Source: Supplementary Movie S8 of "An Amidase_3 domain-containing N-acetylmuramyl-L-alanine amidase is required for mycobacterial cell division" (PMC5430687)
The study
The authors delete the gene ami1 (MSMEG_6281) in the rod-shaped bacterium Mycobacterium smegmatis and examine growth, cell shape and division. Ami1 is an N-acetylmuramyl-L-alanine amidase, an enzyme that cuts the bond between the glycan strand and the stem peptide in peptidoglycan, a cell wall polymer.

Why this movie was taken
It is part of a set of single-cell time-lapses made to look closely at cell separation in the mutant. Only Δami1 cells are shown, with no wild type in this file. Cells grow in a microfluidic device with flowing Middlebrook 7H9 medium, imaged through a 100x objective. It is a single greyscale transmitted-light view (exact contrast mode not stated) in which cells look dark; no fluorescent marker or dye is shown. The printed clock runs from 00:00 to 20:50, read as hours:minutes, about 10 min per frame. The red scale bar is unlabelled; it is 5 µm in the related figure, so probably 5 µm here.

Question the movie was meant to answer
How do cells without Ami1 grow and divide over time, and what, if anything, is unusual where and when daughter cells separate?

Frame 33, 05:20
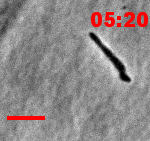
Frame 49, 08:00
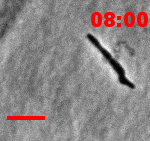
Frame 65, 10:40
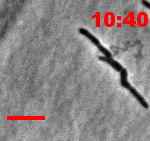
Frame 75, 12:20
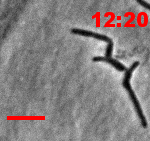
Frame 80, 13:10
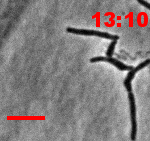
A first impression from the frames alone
Anchored thread extruded from the division site faster than the cell grows. Seen: a low-contrast thread with a swollen tip leaves one flank of the constriction at about 05:50, reaches about 2.5 µm by 06:40 (5 µm bar assumed), then lengthens into a curled, beaded track. Its base stays at the joint, and it begins more than 3 h before the cleft. By the notes' measurements its tip advances about 3 µm/h while the whole rod gains about 0.4 µm/h, so polar wall synthesis is an unlikely source. It curls rather than streaming straight in the flow, so it may stick to the surface. Inference: it could be a membrane tube, untrimmed septal wall, or leaked cytoplasm or DNA escaping through a local wall defect. The rod stays dark and growing, so a full lysis event is unlikely.

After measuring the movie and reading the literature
Amidase mutant spills envelope thread at division site
One bacterium lacking a cell-wall-cutting enzyme pushed out a curled, beaded thread where it was about to divide; this is real, but it is exactly what the authors filmed, arrowed and stained, and what the thread is made of remains untested beyond a membrane dye.

What is untested comes first: no wall, DNA or inner-membrane label, no electron microscopy of the thread, and no count per division exist for this event. One cell was measured.

In that cell the thread is real. At the mid-cell constriction a pale outgrowth appears on one flank at frames 35-36, gains a swollen tip and becomes a looped, beaded track whose base stays at the joint. Dark pixels in a fixed zone rise from about 20 to 190, while the mirror zone stays below 28.

The stated speed needs narrowing. The tip moves fast only at first, reaching about 2 µm by frame 41, then hardly moves until frame 47 while the thread behind it lengthens. Feeding from the division site is the likely reason (inference). Rod growth also slows from frame 26, before the thread is seen: four-fold by length, but 2.4-fold by area. This may be ordinary septation. Length and darkness do not fall, and both sides grow on, so full lysis is out; a small leak is not.

Movie S9 is the same cell: 12 of 12 frames match at 1.27-fold enlargement. It is therefore no replicate, and its clock disagrees, 08:45 against 05:50 at onset. Methods allow both 10 and 15 min intervals, so hourly rates are uncertain 1.5-fold.

S9 also holds a membrane-dye test. FM4-64 marks the thread, and its basal clump lights up before the cells (28 against 3-5.5 units). The tail does not stand out: 8.5 against 5.5 early, and 108 against 112 later. Lipid is present; whether it is a tube, vesicles or wall carrying lipid cannot be told. Saying that the dye confirms cell wall goes further than a membrane dye allows.

The paper reports the finding itself. Fig. 6A arrows this cell, Fig. 6B shows dye uptake in another, Fig. S8 shows four chosen microcolonies, and the text proposes septal wall left undegraded. Figs 1, 2, 4 and S6 show no marked thread. None was seen by eye in S1, S2, S6 or S7, which is weak evidence, since two of those movies are mutant and also lack it.

The nearest outside result is tube-like and chained vesicles in a stressed mycolic-acid relative; Bacillus extrudes membrane through wall holes but mostly dies. The observation is true and already published. What remains is small: one-cell kinetics, partial staining order and a clock mismatch.

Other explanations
1. Untrimmed septal wall, the authors' model (about 40% as main component). For: amidase missing, abnormal septa in about 20% of cells, altered cross-links. Against: no wall label; soft, looping, beaded look. Not excluded.
2. Membrane tube or vesicle chain (about 40%). For: beads, apparent base feeding, early staining of the clump; tube-like and chained vesicles in a mycolic-acid relative. Against: the tail does not stain clearly faster or brighter than cells; no ultrastructure.
3. Leaked cytoplasm or DNA (about 10%). For: a local defect is possible; growth slows around onset. Against: no fall in length or darkness, FM4-64 positive. A small leak would be missed.
4. Full lysis (under 3%): both sides grow on.
5. Captured debris (under 5%): it lengthens gradually from the joint over more than 15 frames, and the authors show it at other septa.
6. Bud or polar growth (under 3%): stays thin and pale, unlike buds in S2.

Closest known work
Nearest: PMC5430687 (source, opened): same cell, same thread, same site, read as excess septal wall. Left as new: only one-cell kinetics, staining order, and the clock mismatch.
PMC7835258 (opened): Corynebacterium glutamicum makes tube-like and chained vesicles under DNA damage, penicillin or biotin limitation. Differs: no amidase deletion, no single thread anchored at a septum in the passages read.
PMC5589764 (opened): Bacillus subtilis extrudes membrane through endolysin-made wall holes. Differs: those cells mostly die.
PMC7064781 (opened): M. tuberculosis lacking Ami1 has normal length and septa; no shedding in the passages read.
PMC7694207 (opened): M. abscessus lacking Ami1 shows no division defect, and it notes that an independent M. smegmatis study did not confirm the atypical division.
PMC3585148 (opened): RipA dysregulation in M. smegmatis gives chains, bulging and lysis; no thread in the passages read.

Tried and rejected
A low-threshold ridge filter over the whole flank picked up texture before onset (67-133 pixels, control flank similar), so a fixed zone with a mirror control was used. Matching S8 to S9 without rescaling gave wrong frames; with rescaling it worked. First segmentation crashed. A search for a drop in rod length or darkness as a sign of leakage found none, but would miss a small leak. Fixed-box dye values mixed cells and background and were replaced by masks. A four-fold growth pause was narrowed, since area gives 2.4-fold. 'The thread stains before the cells' was narrowed to the basal clump.

